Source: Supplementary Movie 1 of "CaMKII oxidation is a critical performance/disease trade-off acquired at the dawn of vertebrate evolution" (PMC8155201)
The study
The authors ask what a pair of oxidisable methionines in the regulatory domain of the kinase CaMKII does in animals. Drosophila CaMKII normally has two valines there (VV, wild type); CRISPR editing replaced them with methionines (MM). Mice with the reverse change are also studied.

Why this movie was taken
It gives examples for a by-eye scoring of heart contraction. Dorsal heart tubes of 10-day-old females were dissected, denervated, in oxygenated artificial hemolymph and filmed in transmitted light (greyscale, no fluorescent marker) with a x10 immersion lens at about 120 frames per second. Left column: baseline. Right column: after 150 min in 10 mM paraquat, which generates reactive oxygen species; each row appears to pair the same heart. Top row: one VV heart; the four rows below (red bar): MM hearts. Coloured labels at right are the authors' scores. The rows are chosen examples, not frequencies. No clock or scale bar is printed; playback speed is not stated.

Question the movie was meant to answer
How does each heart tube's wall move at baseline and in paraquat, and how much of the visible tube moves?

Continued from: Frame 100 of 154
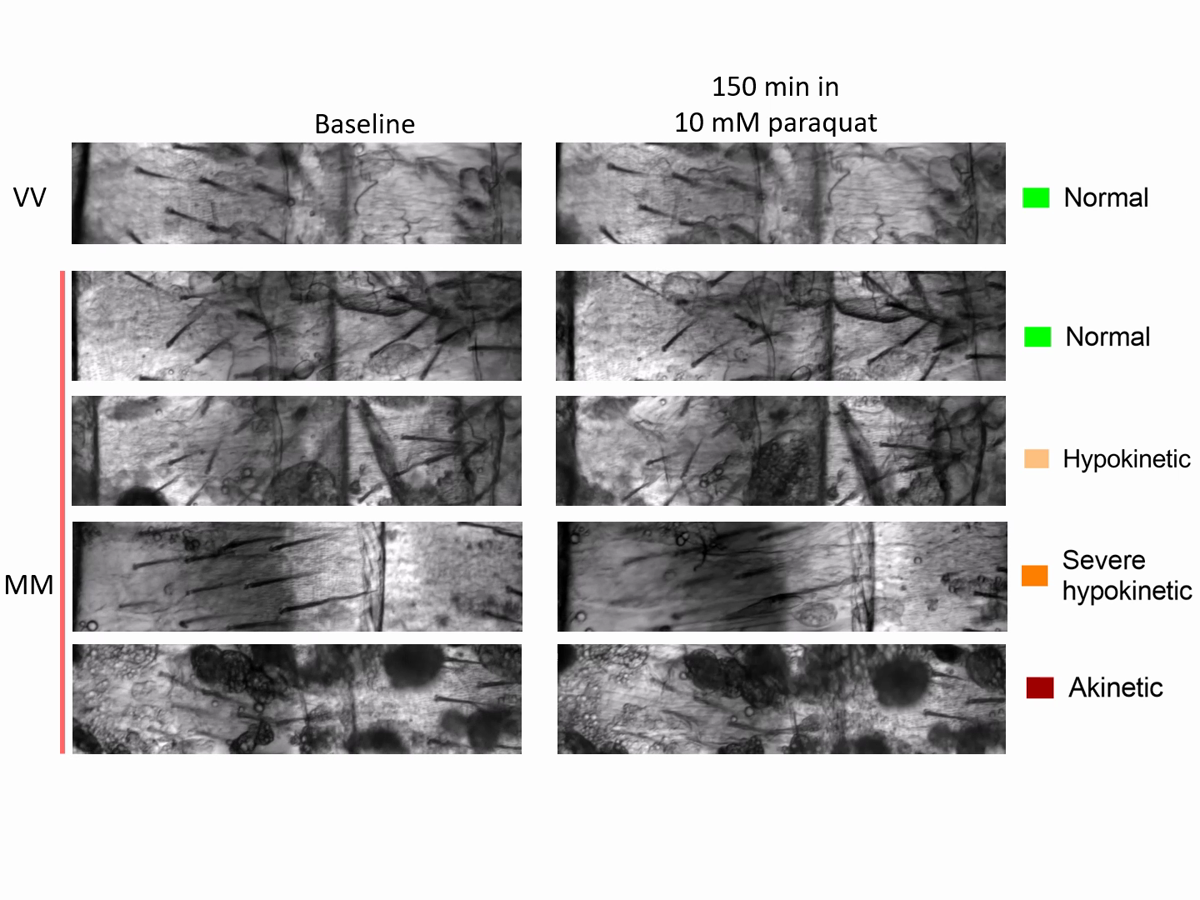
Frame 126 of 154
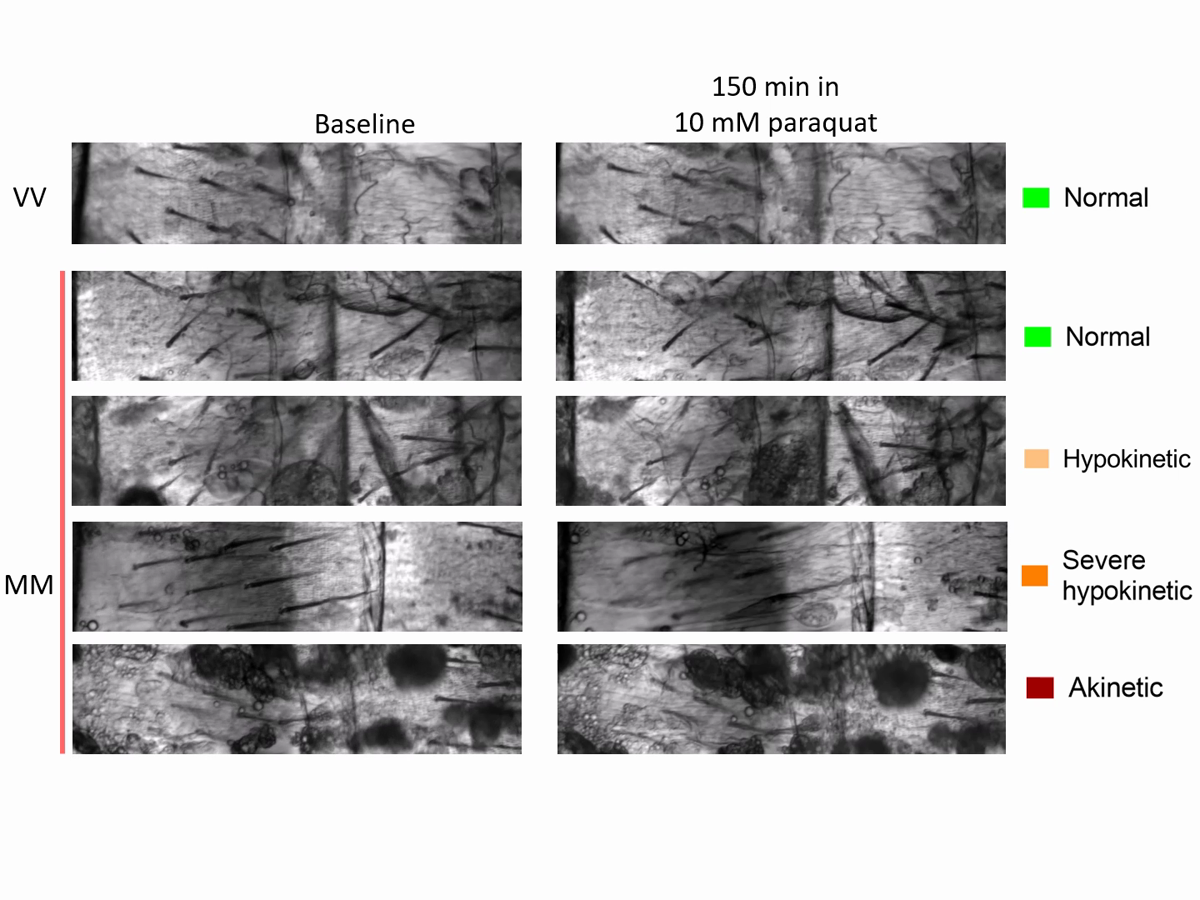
The bottom MM heart breaks its rhythm before any oxidant is given. After beats about 14 to 17 frames apart, it contracts again after only about 10, then starts another squeeze at its posterior end before relaxation is complete. This looks like a premature beat. In other work, ectopic beats of this kind occur in young wild-type flies and become commoner with age (PMC4087024), so the MM kinase need not be the cause. The baseline heart in the severe hypokinetic row also shortens its interval, whereas the normal MM heart stays evenly paced, with two beats and a rest between them.

In paraquat, the severe hypokinetic heart twitches twice at its anterior end on its usual schedule, more evenly than it beat before treatment. Its problem is therefore probably force or spread, not the pacemaker. The hypokinetic heart's posterior tissue remains pulled lengthwise at first; another anterior squeeze follows, and the posterior tissue then slides back. The central mass shifts slightly with the anterior squeeze, probably dragged by it.

The akinetic heart shows no beat and no new slow narrowing. The VV and normal MM hearts contract and refill. Wall motion alone cannot say whether conduction, calcium release or the myofibrils have failed.

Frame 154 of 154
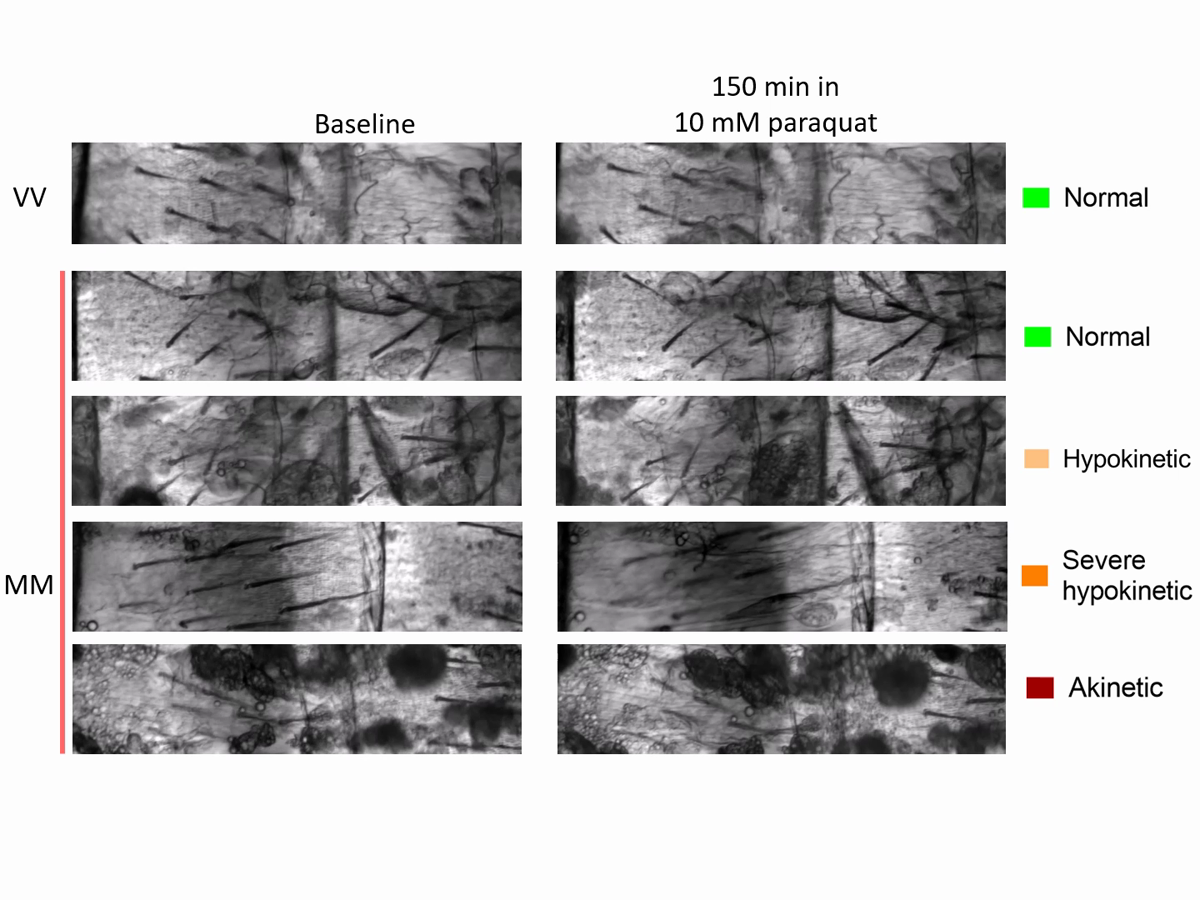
The hearts that still beat do so to the end of the record, each on its own schedule. At baseline, the bottom heart completes its premature beat, waits about 17 frames, contracts again and is starting another squeeze as the movie closes. The severe hypokinetic row draws its lateral clusters inward and lets them go. The heart in the hypokinetic row contracts, relaxes and begins another pull.

After paraquat, the VV heart squeezes late in the interval and releases it. The MM heart scored normal beats twice and ends relaxed, so the edited kinase does not guarantee failure. The hypokinetic heart squeezes its anterior half twice, about 20 frames apart; as the second relaxes, its posterior tissue begins to slide lengthwise again. The severe hypokinetic heart twitches twice more at its anterior end and is starting a further twitch at the close, so its tiny rhythm never stops.

Only the akinetic heart shows no beat here. The MM examples therefore form a series: whole-tube squeeze, anterior half only, a small anterior twitch, none. Oxidised MM CaMKII disrupting calcium cycling or cell-to-cell spread is a plausible cause, but these examples establish neither mechanism nor frequency.

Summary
The fly heart is a myogenic tube: calcium release drives circular myofibrils to squeeze it, and calcium clearance with elastic attachments refills it. All five baseline hearts beat along their whole visible length without neural drive. Mean intervals between beats were about 27 frames (VV), 11 (MM normal), 18 (hypokinetic row), 18 (severe hypokinetic row) and 14 (bottom row).

After paraquat the VV heart beat five times (near frames 23, 52, 86, 118 and 151) and the MM normal heart eleven times, with one pause of about 24 frames (26 to 50), twice its usual 12. The hypokinetic heart beat eight times, about 20 frames apart, but only in its probably anterior half. The severe hypokinetic heart twitched about every 13 frames from start to end, only at its anterior end. The akinetic heart never beat; one short stretch narrowed slowly and reopened (about frames 5–75). Oxidised MM CaMKII disturbing calcium cycling is a plausible cause, but no molecule was observed.

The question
The movie answers it well for these five hearts. In paraquat, tissue moves along the whole visible tube in the VV heart and most of it in the MM normal heart. In the hypokinetic heart, inward movement is near baseline in the anterior quarter, about two-thirds of baseline in the next, roughly an eighth in the third and undetectable in the last (frames 33, 72, 133). The severe hypokinetic heart moves tissue at its anterior end about a fifth as far as at baseline, fading over the anterior third (frames 13, 26, 39). That twitch distinguishes it from the akinetic heart. The scores thus track both how far contraction spreads and how strong it is. The wall is often hidden, so motion is read from attached tissue. Absolute rates cannot be derived without a clock, about one frame in five repeats its predecessor, and genotype frequencies are not shown.

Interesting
1. The severe hypokinetic heart kept a rhythm more even than before treatment, and faster if both columns play at the same speed (13 against 18 frames). Pacing had survived while force or spread was lost. I am confident of the twitch, less so of its source: an end could be tugged by contraction outside the field. Whole-tube voltage and calcium imaging would decide.

2. The hypokinetic heart beat in front and not behind. Conduction could be blocked, perhaps at gap junctions, or the posterior myofibrils could fail despite excitation. Its posterior tissue slid lengthwise without narrowing in two slow episodes (about frames 4–20 and 94–113), with another starting at the end, so some muscle there could still pull. Ventral longitudinal muscle (PMC10744189) or body-wall muscle are candidates. Electrical pacing of the posterior end would separate block from contractile failure.

3. The akinetic heart's slow narrowing reached roughly a quarter to a third of the beat-sized movement at that place before treatment and lasted about five beat intervals. A slow local calcium wave would mean the myofibrils still work; an outside muscle is the alternative. My confidence in the movement is high, in its cause low. Because it reopened, this heart probably stopped relaxed. Calcium imaging with caffeine would test it.

4. The bottom MM heart fired a premature beat before paraquat (peaks near 113, 123 and 128), with posterior tissue contracting again before relaxation was complete. Ectopic beats also occur in wild-type flies (PMC4087024), so one event says nothing about genotype. Long recordings of many VV and MM hearts would.

